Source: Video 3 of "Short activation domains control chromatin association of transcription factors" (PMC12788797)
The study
The authors fuse short activation domains (39–60 amino acids) and their mutants to a synthetic transcription factor (HaloTag, estrogen-binding domain, six synthetic zinc fingers, V5 tag). They use live U2OS cells to ask whether these domains affect how the factor associates with chromatin, using single-molecule tracking and fluorescence recovery after photobleaching (FRAP).

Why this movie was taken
It is an example FRAP recording of one nucleus expressing the factor with the HIF1α activation domain; another video shows CITED2. HaloTag is labelled with TMR dye; the colour map shows its intensity. Confocal, 37°C; a spot of 0.75 µm radius is bleached with 561 and 405 nm lasers at frame 16. Top row, left to right: FRAP movie, nuclear mask, bleach-spot mask, overlay with the spot circled. Below: normalized spot intensity against time relative to bleach, in seconds, drawn as the movie plays (about -5 to 54 s). Scale bar 5 µm.

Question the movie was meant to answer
How does fluorescence in the spot change over time after bleaching, and what happens in the rest of the nucleus?

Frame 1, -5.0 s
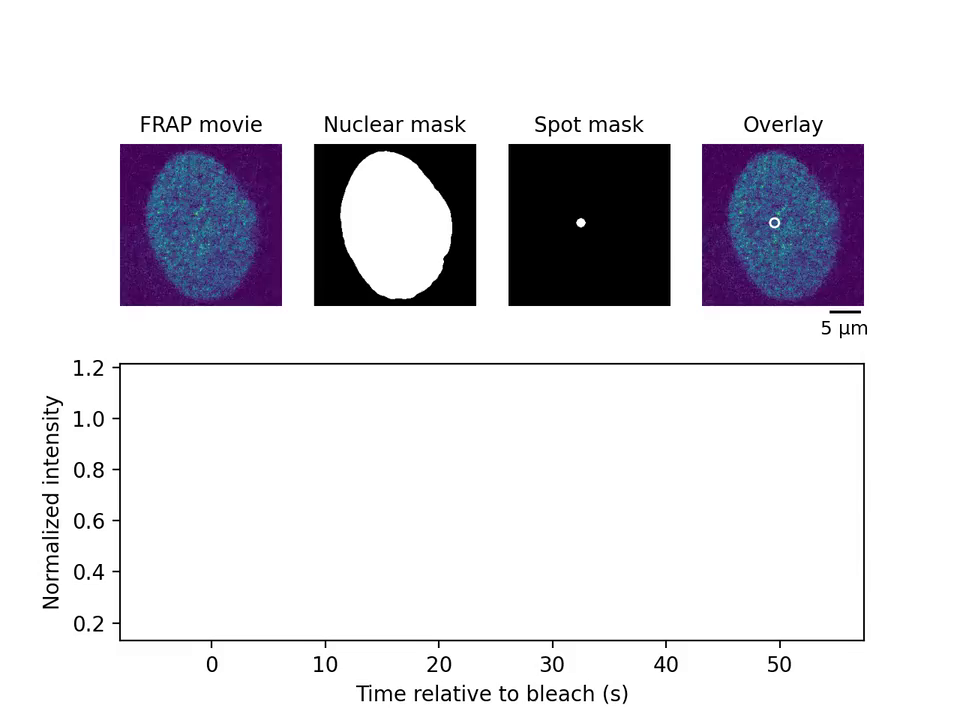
The factor in this living U2OS nucleus is in its resting, unbleached state. TMR-HaloTag signal fills an oval nucleus roughly 18 by 24 µm and falls almost to background outside it, so nearly all the detectable factor is nuclear. Estrogen-binding domains are known to hold fusion proteins in the cytoplasm until ligand releases them, so this cell has probably received ligand.

Within the nucleus, six zinc fingers give the factor its grip on DNA, while the short HIF1α activation domain recruits coactivators; in other work it binds p300/CBP. Such a factor normally alternates between diffusing through the nucleoplasm and pausing on chromatin, at specific sites or more briefly elsewhere. The signal is finely granular, with slightly brighter specks near the centre but no large condensates. The grain could reflect uneven chromatin association, though single-scan noise probably contributes much of it.

The circled spot still matches its surroundings, and the intensity trace is empty. Bleaching will irreversibly darken the TMR there without removing the protein, so any recovery must come mainly from unbleached molecules exchanging in. Freely diffusing factor should refill such a small spot quickly, whereas chromatin-bound factor must first let go, which slows the return.

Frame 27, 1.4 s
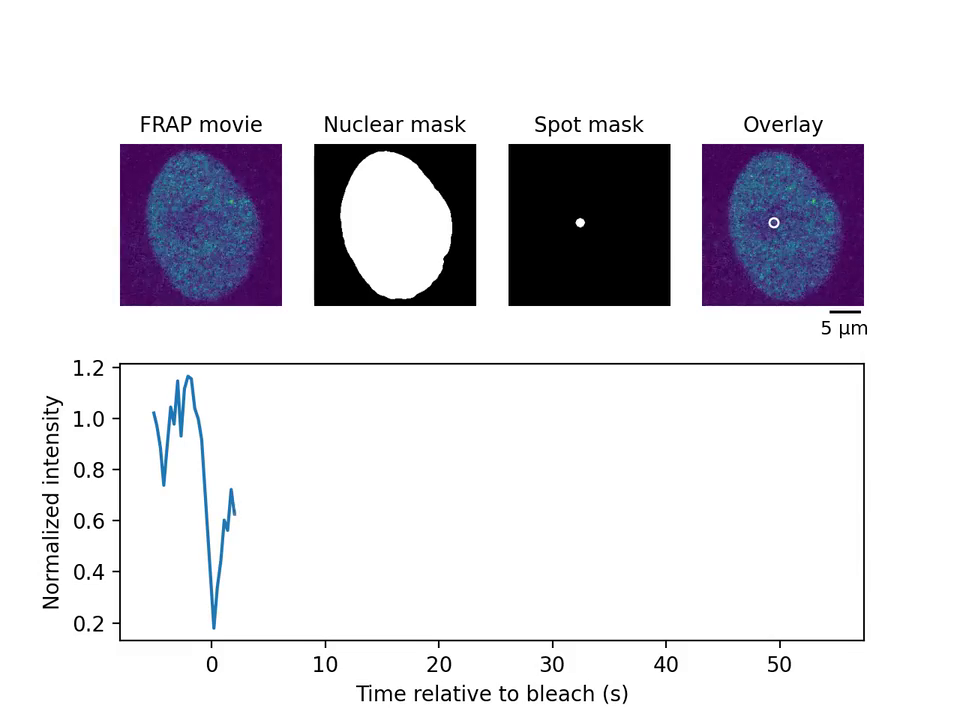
The bleach has darkened most of the labelled factor in the spot, and unbleached molecules are already replacing it. Normalized intensity falls from about 1 to 0.18, then climbs to roughly 0.6–0.7 by 2 s on the plot's clock, so about half the loss is regained in under two seconds. Much of the factor is therefore mobile, though pre-bleach swings of 0.74–1.17 make single points unreliable.

A soft dim zone extends about 3 µm from the spot centre, far beyond the 0.75 µm circle, and outside the circle it still holds about 70% of its earlier signal. Bleached molecules probably spread outward during the roughly one-second gap between scans, although stray bleaching light could add to it. The whole nucleus loses about 7% of its signal, while nucleoplasm more than 5 µm away loses only about 2% and is the likely source of replacements.

Freely diffusing protein of this size would typically refill such a spot in well under a second. The slower return suggests brief chromatin binding, but the zone also shapes it: the zone barely brightens while the spot climbs towards the zone's level, so this first phase is largely local mixing between the two.

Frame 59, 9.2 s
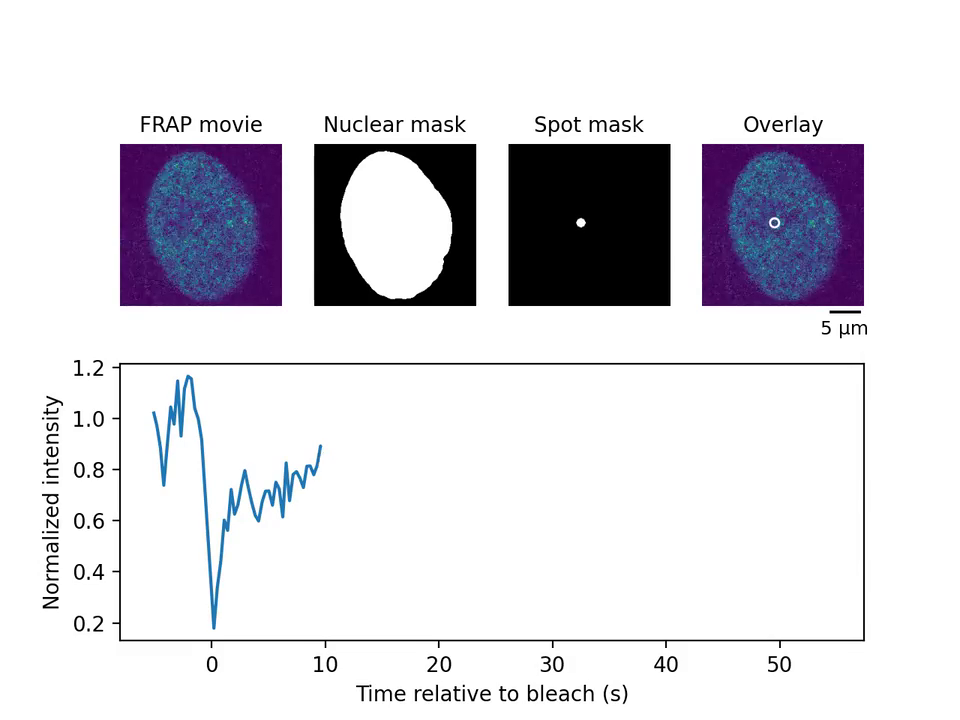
The factor is now exchanging more slowly: after the first rapid return, the spot gains only about another 0.15 in normalized intensity over some seven seconds. The trace hovers around 0.6–0.8 until roughly 6 s on the plot's clock, then drifts to about 0.8. Its last point, 0.89, lies within the scatter.

The spot and the dim zone around it now recover almost together. The zone 1.5–3 µm out rises from about 0.7 to 0.8 of its pre-bleach signal, so the slow phase belongs to the whole depleted region and not to the circle alone. Refilling of that region by diffusion would give such a tail. So would a mixed population, in which free molecules mix first and bleached ones held on chromatin must release over seconds before fluorescent ones take their places. Simple diffusion at one rate explains this poorly, because a rate fast enough for the first two seconds would have refilled the region further by now. That favours some binding without proving it.

Nucleoplasm more than 5 µm away has slipped to about 95% of its pre-bleach level while the nuclear total stays level, as expected if bleached molecules are spreading into it. Recovery is incomplete but still rising, so it does not yet establish a stably bound fraction.

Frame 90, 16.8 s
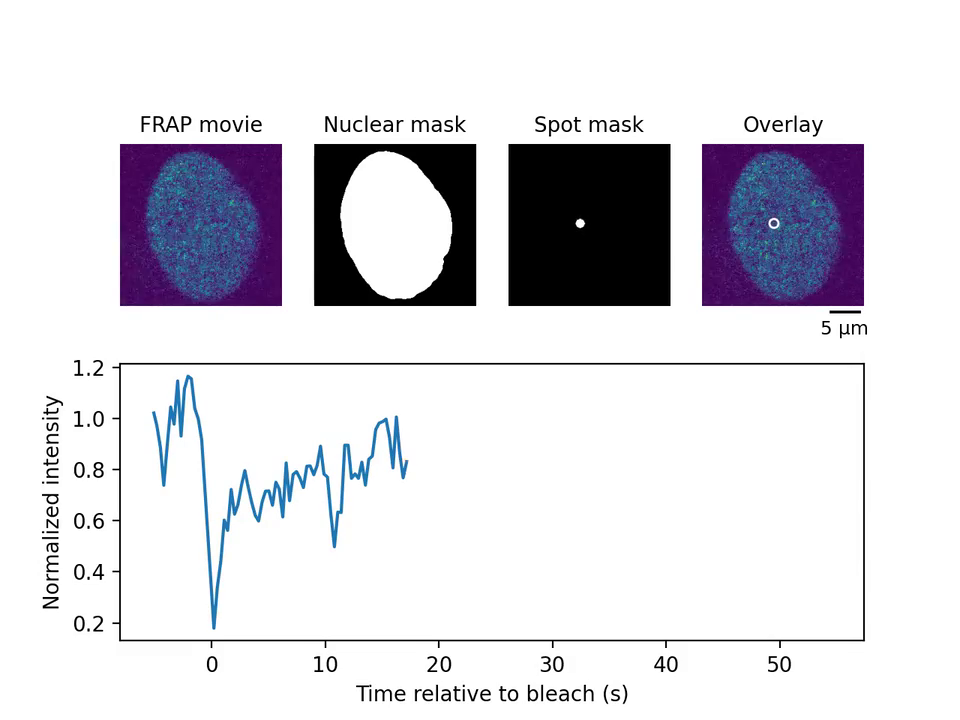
The factor continues to exchange slowly, and most of the spot's fluorescence has now returned. From about 14 to 17 s on the plot's clock, the trace mostly lies between 0.77 and 1.0, averaging close to 0.9, compared with roughly 0.8 near 9 s. The drop to 0.5 near 11 s reverses within about a second and has no visible counterpart across the nucleus, so it is probably measurement noise in a small spot rather than a real loss of factor.

The dim zone around the spot has largely merged into the granular nucleoplasm to the eye, as expected if bleached and unbleached molecules are mixing. It has reached about 0.87 of its pre-bleach signal, level with the spot, so most molecules throughout the depleted region seem to have been replaced within about 15 s. Any factor held on chromatin much longer is probably a minority, though this noise could hide a modest bound fraction. The slow rise could still combine chromatin release with refilling of the wider zone.

The rest of the nucleus pays for this recovery: beyond 5 µm the signal has eased to about 95% of its starting level, too gradual to notice by eye, while the nuclear total holds at 93%. Bleached molecules are therefore being shared out rather than more dye being lost.

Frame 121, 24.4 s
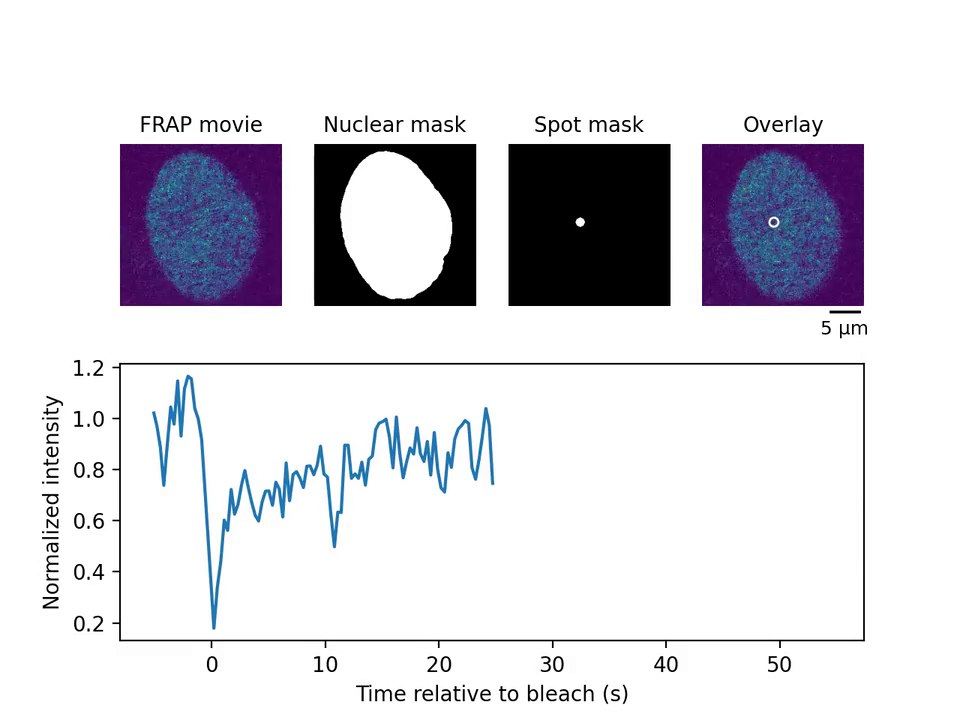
The factor in the spot has come close to a steady mix with the rest of the nucleus, so the visible recovery has nearly stalled. From about 17 to 25 s on the plot's clock, the trace swings between 0.71 and 1.04 around a mean near 0.87, no higher than at 14–17 s. These swings resemble the pre-bleach scatter, so the final drop to 0.75 need not mean that factor left.

Binding and release presumably continue, but they become invisible to FRAP once arriving and departing molecules carry similar fractions of bleached dye. The flattening suggests that most exchange finished within roughly 15 s.

The mean remains below 1, and dye lost from the nuclear pool accounts for part of the gap: the whole nucleus holds only about 93% of its pre-bleach signal, so full mixing would bring the spot to about that level. A small, longer-bound fraction, incomplete mixing or an imprecise baseline could explain the rest. The spot no longer stands out from the granular nucleoplasm. Nucleoplasm beyond 5 µm stays near 95% of its starting level, and the nucleus does not visibly reorganize.

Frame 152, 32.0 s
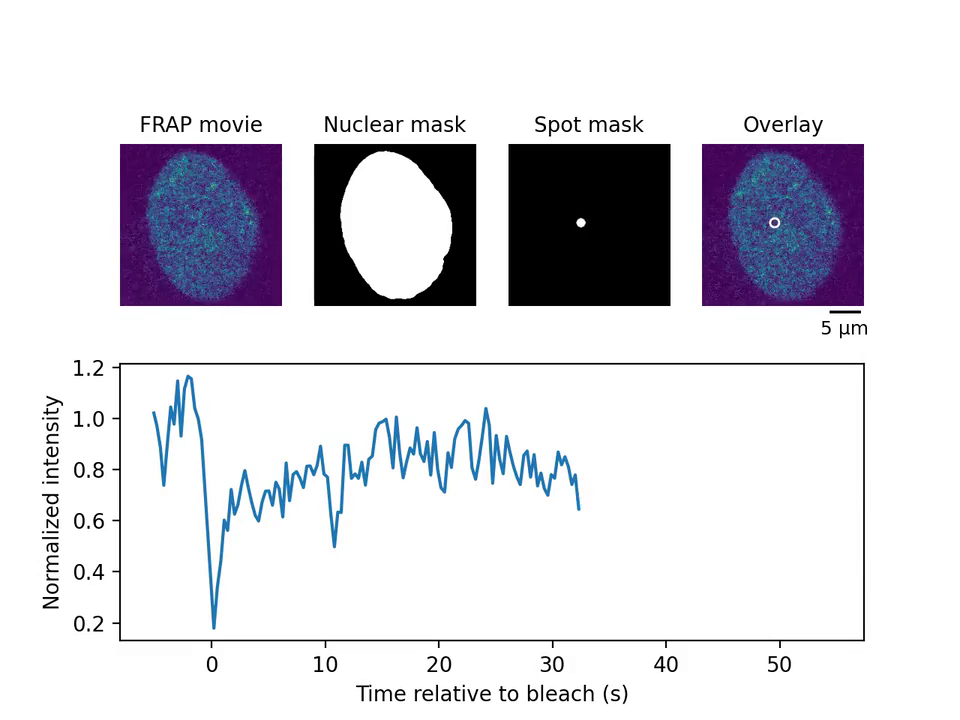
The factor shows no further recovery in the spot, as expected once labelled and bleached molecules are largely mixed. From about 25 to 32 s on the plot's clock, the trace sags to a mean near 0.8 and ends at 0.64, compared with about 0.87 over the preceding eight seconds.

Exchange alone should not darken a refilled spot, because neighbouring nucleoplasm keeps supplying factor at the same average brightness. The sag is confined to the small circle: the zone 1.5–3 µm out holds at about 0.88 and the nuclear mean at about 0.92 of their pre-bleach levels. Dye bleaching by imaging or a shift of focus would be expected to dim these too, so slow noise in a small spot is the likelier cause. A brief local fall in factor concentration remains possible, but no discrete dim patch has formed.

The mean near 0.9 at 14–17 s may have been partly a high excursion, so the plateau is better placed loosely at 0.8–0.9. That makes both the end of the slow phase and any longer-bound fraction less certain. Nucleoplasm beyond 5 µm has settled to about 93%, close to the nuclear mean, so bleached factor is now almost evenly shared outside the depleted region.

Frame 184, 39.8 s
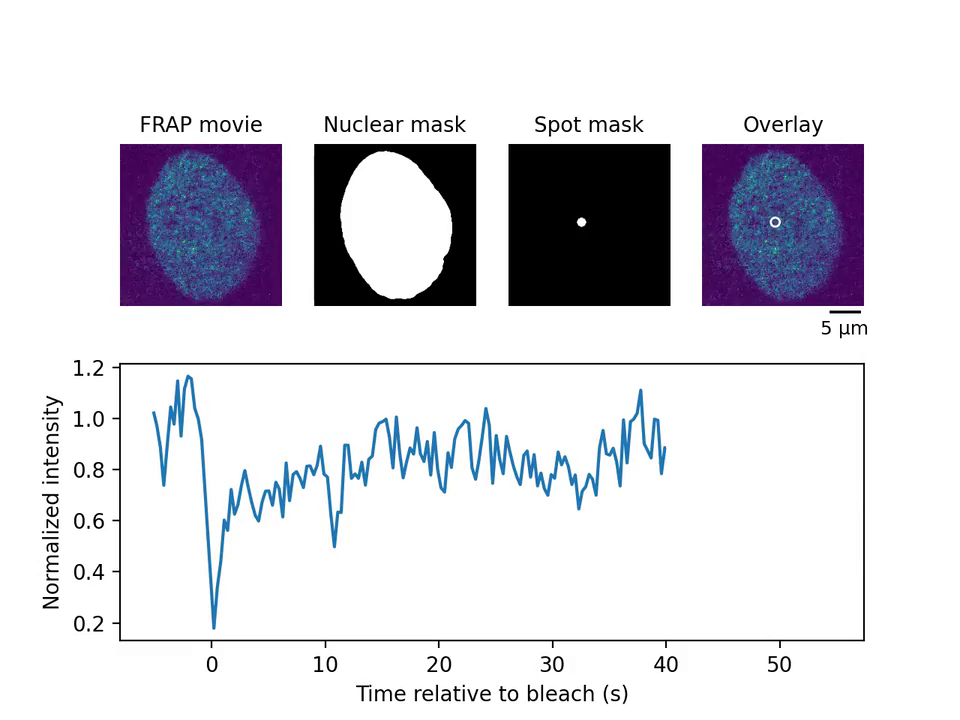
The factor in the spot remains at or near its exchange plateau, and the earlier sag has reversed. From about 34 to 40 s on the plot's clock, the trace swings between 0.70 and 1.11 around a mean near 0.9, up from about 0.8 over the preceding several seconds.

This rebound weakens a lasting local loss of factor as an explanation for the sag, because that would not readily undo itself. The surrounding zone and the nuclear mean stay almost unchanged while the circle rises, so slow noise in a small spot fits better than a focus shift. A late release of chromatin-bound molecules could also raise the signal, but the trace had already reached similar values at 14–25 s, so a new recovery phase is not needed to explain the rise.

The spot blends into the granular nucleoplasm. The region within 3 µm now holds about 0.89 of its pre-bleach signal, against about 0.93 in nucleoplasm beyond 5 µm. Most of the factor has therefore exchanged, and any fraction bound for tens of seconds is probably small, though scatter this large could still hide one.

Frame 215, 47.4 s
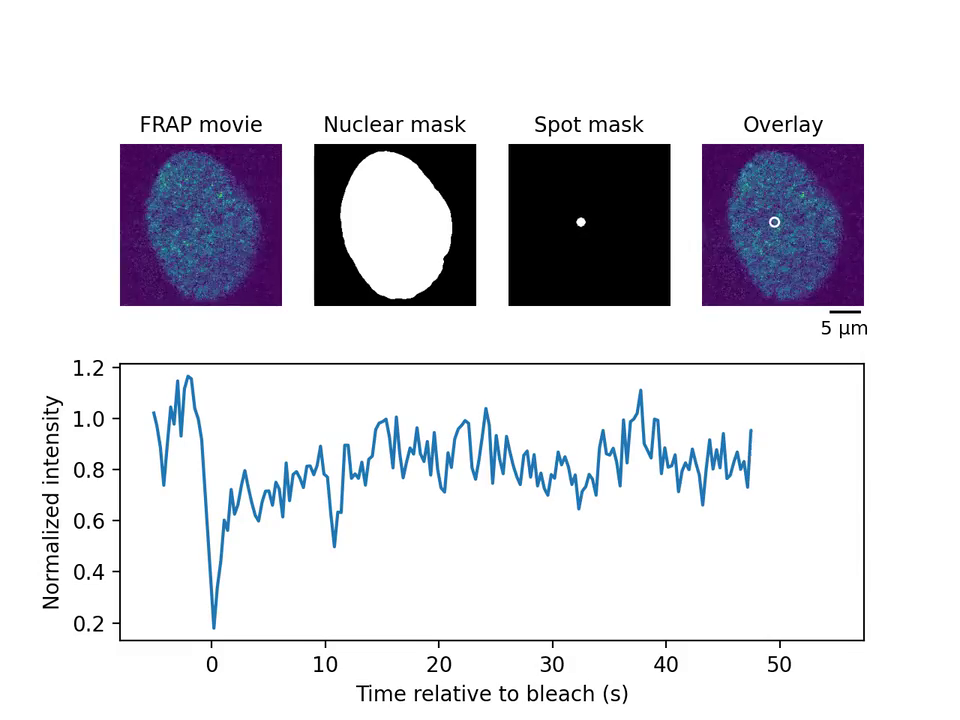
The factor stays at its exchange plateau, with no net gain in the spot. From about 40 to 47.5 s on the plot's clock the trace scatters between 0.66 and 0.95 around a mean near 0.82. The preceding rise to about 0.9 therefore did not last, which favours slow noise over late release of chromatin-bound factor.

Averaged over the past 30 s, the plateau lies near 0.85. Taken at face value, about 80% of the bleached loss has been recovered. The spot covers only about 0.5% of the nuclear area, yet the nucleus lost about 7% of its signal at the bleach, because the dim zone was so much wider than the circle. Complete mixing would therefore return the spot only to about 0.92, and the plotted trace appears not to be corrected for this. Measured against what was available, roughly 90% has returned, leaving about a tenth for molecules bound for tens of seconds. That is still a loose estimate, because the pre-bleach baseline is short and noisy.

Nucleoplasm beyond 5 µm sits at about 92–93% of its starting level, so the bleached dye now darkens the rest of the nucleus slightly too.

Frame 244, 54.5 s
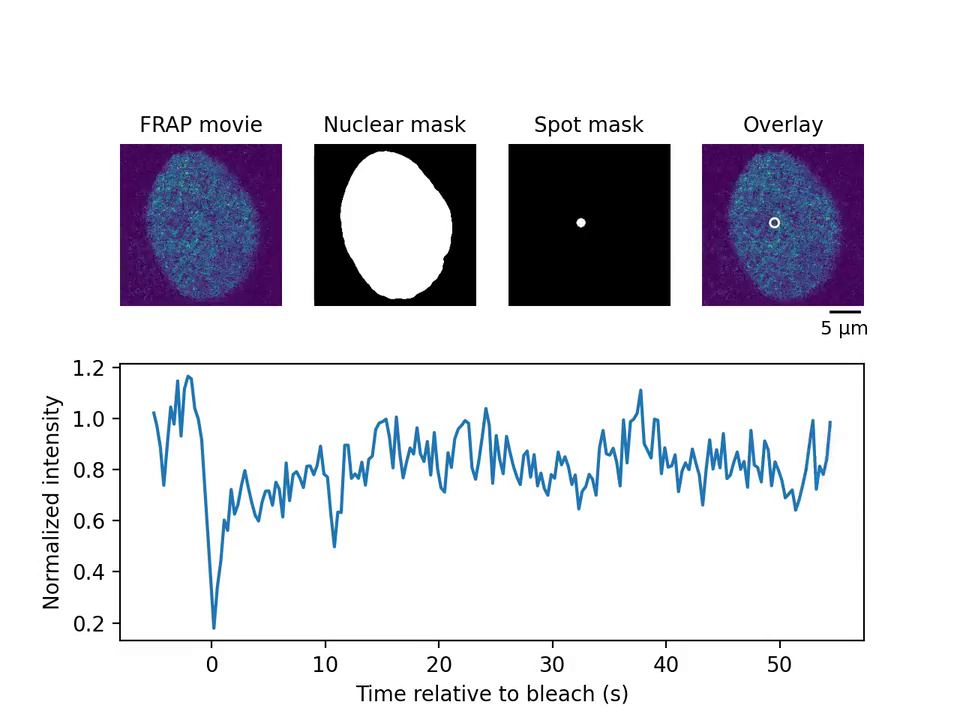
The factor ends the recording at its exchange plateau, with no further net recovery. After 47.5 s on the plot's clock, the trace dips to 0.64 near 51 s, then swings between 0.72 and 0.99, for a mean near 0.8. Because the dip reverses within about two seconds and leaves no dark patch in the nucleus, it does not indicate lasting loss of factor.

Overall, about half the bleached signal returned within two seconds and most of it by roughly 15 s. Most molecules are therefore mobile, probably combining diffusion with chromatin visits lasting up to seconds. The nucleus as a whole ends at about 91% of its pre-bleach signal, so lost dye explains part of the remaining shortfall; longer-bound molecules or baseline error could explain the rest.

Nucleoplasm beyond 5 µm has also dimmed to about 92%, mostly by mixing with bleached factor, with slight imaging bleach probably added late. Averaged over many scans, the granular pattern still resembles the pre-bleach one, so the factor keeps an uneven distribution for nearly a minute even while its molecules exchange. What the HIF1α domain adds to chromatin association cannot be read from this one noisy nucleus. That needs averaged curves compared with mutants or a factor lacking the domain.

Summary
The synthetic factor, carrying zinc fingers and the HIF1α activation domain, is concentrated in the nucleus, where it presumably alternates between diffusing and binding chromatin briefly. Before the bleach (-5 to 0 s) TMR signal is granular throughout the nucleus, and the spot reads about 1 with wide scatter. Bleaching darkens the dye but leaves the protein in place, so recovery reports exchange with unbleached molecules. Spot intensity falls to 0.18, and a softer dim zone reaches about 3 µm from the spot centre. Roughly half the loss returns within 2 s, largely by mixing with this zone. Spot and zone then refill together more slowly, the spot reaching about 0.8 by 9 s and 0.8–0.9 by roughly 15 s. From then to 54 s it fluctuates around 0.84 with no lasting gain. Most of the factor is therefore mobile. The slow phase probably combines release from chromatin over seconds with refilling of the wide depleted zone.

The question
The movie answers this clearly in outline and partly in detail. Fluorescence in the spot drops sharply, recovers quickly and then slowly, and levels off near 0.84, about 80% of the loss regained. The trace at 1.4 and 9.2 s shows both phases; the frames at 24.4, 39.8 and 54.5 s show the plateau. The rest of the nucleus does change, though too little to notice by eye. The nuclear total drops about 7% at the bleach, holds there for some 25 s and ends near 91%. Nucleoplasm more than 5 µm from the spot slips from about 98% just after the bleach to 95% by 17 s and 92% at the end, as bleached molecules mix in, with slight imaging bleach probably added late. Against this smaller pool, roughly 90% of the possible recovery occurred. Scatter of 0.2 or more prevents firm rates or a bound fraction, and one nucleus cannot show what the HIF1α domain contributes.

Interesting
1. The factor returns in two phases. This could mean a diffusing pool plus molecules pausing on chromatin for seconds. Diffusion at one rate, started from the first post-bleach profile, does not reproduce both: a rate fast enough for the first 2 s refills the region too soon. For comparison, the glucocorticoid receptor recovers fully within 30 s, with DNA visits of about 0.7 and 2.3 s [PMC3954550]. Confidence is moderate, because the wide bleach shapes the curve and the starting profile is noisy. Varying the spot size would help: a binding-limited phase should change little, a diffusion-limited one should slow in larger spots. A zinc-finger mutant that cannot bind DNA should lose a binding phase.

2. The plateau stays below 1 for about 40 s. Lost nuclear dye accounts for nearly half the gap; the spot also ends about a tenth lower than distant nucleoplasm, relative to before the bleach. A minority of molecules may bind for tens of seconds. Confidence is low, since the baseline is short and local noise is large. Averaging many nuclei, correcting for whole-nucleus loss and comparing fixed cells would test this; long-interval single-molecule tracking could detect long binding directly.

3. The factor forms no large, lasting condensates, but its granular pattern is not all noise. Most of the speckle in any one scan is gone in the next, yet averages of many scans before the bleach and near the end share much of the same fine pattern. The factor may keep following an uneven chromatin landscape while individual molecules come and go. Confidence is moderate for the lasting pattern and low for its cause. Imaging a DNA or histone label together with the factor, and a DNA-binding mutant, would test it.

